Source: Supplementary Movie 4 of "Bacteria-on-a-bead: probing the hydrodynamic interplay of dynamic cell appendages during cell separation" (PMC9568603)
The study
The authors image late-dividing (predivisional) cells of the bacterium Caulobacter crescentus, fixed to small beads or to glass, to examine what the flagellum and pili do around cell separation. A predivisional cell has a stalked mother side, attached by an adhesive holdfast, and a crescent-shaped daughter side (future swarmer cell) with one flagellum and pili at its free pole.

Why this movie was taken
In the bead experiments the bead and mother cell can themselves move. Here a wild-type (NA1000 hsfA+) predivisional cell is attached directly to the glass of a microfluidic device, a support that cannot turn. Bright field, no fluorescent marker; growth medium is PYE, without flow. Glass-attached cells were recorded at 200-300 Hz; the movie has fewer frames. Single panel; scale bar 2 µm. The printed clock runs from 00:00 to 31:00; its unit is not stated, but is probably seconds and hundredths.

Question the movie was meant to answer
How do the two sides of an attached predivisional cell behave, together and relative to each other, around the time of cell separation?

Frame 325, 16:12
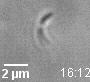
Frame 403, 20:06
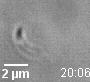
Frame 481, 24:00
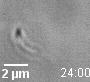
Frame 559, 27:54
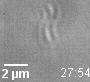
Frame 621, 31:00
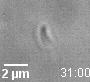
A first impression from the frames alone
The link softens in twist before it breaks: the daughter rolls and flips her curvature while the mother holds still. Seen: from about 29:42 to 30:42 the daughter swings through about 40° and at 30:06 and 30:30 her curve opposes the mother's, while the mother keeps her place and curvature and a narrow waist persists. Before this the pair shared one crescent. A rigid or purely bending link cannot flip the curve in this way. Inference: the joint becomes a swivel while still holding the halves together, and flagellar counter-rotation of the daughter body drives the roll. The coupled-to-uncoupled change is abrupt compared with the long coupled phase, so loss of torsional stiffness could be a late, step-like stage of envelope remodelling. Some daughter-mother rotation is what the study was looking for; the sharpness of the change and the survival of the link are the parts worth measuring.

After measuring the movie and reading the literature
Daughter cell spins on mother before separating
Just before a Caulobacter cell splits, the flagellated daughter half turns independently of its still-attached, nearly still mother, as the authors themselves report and draw in their Figure 3.

Limits first: this is one cell, half of the file's frames were available, and no paralysed-flagellum control or envelope label exists. Cause and mechanism are therefore untested here.

Late in division, a glass-attached Caulobacter cell has a mother half held by its stalk and a daughter half carrying the flagellum. The first reader proposed that, just before separation, the joint stops transmitting twist, so the daughter rolls while the mother stays still.

The pixels support the uncoupling. In 86 usable early frames the halves behave as one rigid crescent: the angle between them stays at 66 deg (SD 6), their axes move together (r=0.96), and the daughter's curve never reverses. In frames 595-615 the axes no longer move together (r=-0.02, 10 usable frames): the daughter swings about 43 deg and her curve is reversed in 5 of 10, most strongly at the two frames the reader named. The daughter's sign held in 27 of 27 analysis settings. A waist is visible in 11 of 11 kept frames.

Several measurements go against a strong version. The mother is faint, and in 5 of 11 late frames, including the two strongest flips, her measured angle fails under stricter settings, so her stillness there rests partly on the eye. The daughter's curvature is already outside the coupled range at 567 and 591, and S-shaped views appear at 549-561 and 583-589, where the mother also turns. At 609 the relative angle is back near its coupled value. Sharpness cannot be measured: the change falls in one sampled step, and my cut test was insensitive. That the motion is a roll is a strong inference from one projection.

By eye, one bead cell in Movie 3 shows the same before release; Movie 2, captioned as firmly connected, does not clearly show it.

The source paper reports the main content: the daughter 'suddenly' rotates about its long axis while joined to a non-rotating mother. Fig. 3 shows flips in what looks like this cell, tracks rotation, gives durations and draws a liquid-like bridge. Fig. 2 and Supplementary Figs 4 and 5 add bead data, durations, direction and frequency. Searches found no closer paper.

The finding is real but is the source paper's own result. What is left as new is a coupling measurement in one cell; a step-like loss of stiffness remains unproven.

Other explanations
(a) Whole-cell turn or out-of-plane view making a rigid crescent look S-shaped: 0.05 for 595-615. Against: mother holds 36-48 deg in 10 usable frames; but she is unstable under stricter settings in 5 of 11. Likely for the earlier S shapes at 549-589, where the mother turns too.
(b) Soft bending hinge without roll: 0.03. For: angle swings. Against: the daughter's own curve reverses in 5 of 11 frames under all 27 settings.
(c) Daughter already detached, only touching: 0.02. Against: waist in 11 of 11 frames.
(d) Separate question, a cut near 593/595 making the change look abrupt: 0.3. For: the caption covers three stages, and the rotation stage here spans about 21 of 621 file frames, about 0.1 s if played at 200 Hz (inference), while the paper's lasts seconds. Against: the mother's position and angle are continuous (32 to 36 deg). It affects abruptness, not the uncoupled state.

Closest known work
PMC9568603 (source, opened): nearest. Same phenomenon, apparently the same cell, with frequencies, durations and liquid-bridge model. Left as new: only a per-frame coupling measurement in one cell.
PMC5607218 (opened): FtsEX and final separation, envelope layers in thin connections of mutants; no daughter rotation in the passages read.
PMC7568532 (opened): a flagellated member turns whole rosettes; no loss of coupling in the passages read.
PMC1251605 (inner and outer membrane constriction): tried, not available; title only.

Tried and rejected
Background correlation as cut detector: insensitive (dips at 115-119 and 327-329 coincide with the dark body far right). Darkest-blob tracking: jumps between bodies out of focus. Curvature in out-of-focus frames 331-593: too few pass. Varying the mother's segmentation: unstable in 5 of 11 late frames, so her late curvature is not used as strong evidence. Rotation frequency: not attempted, true frame interval unknown. Clock: 3 units per frame in base 60, so not seconds and hundredths; not used for timing.

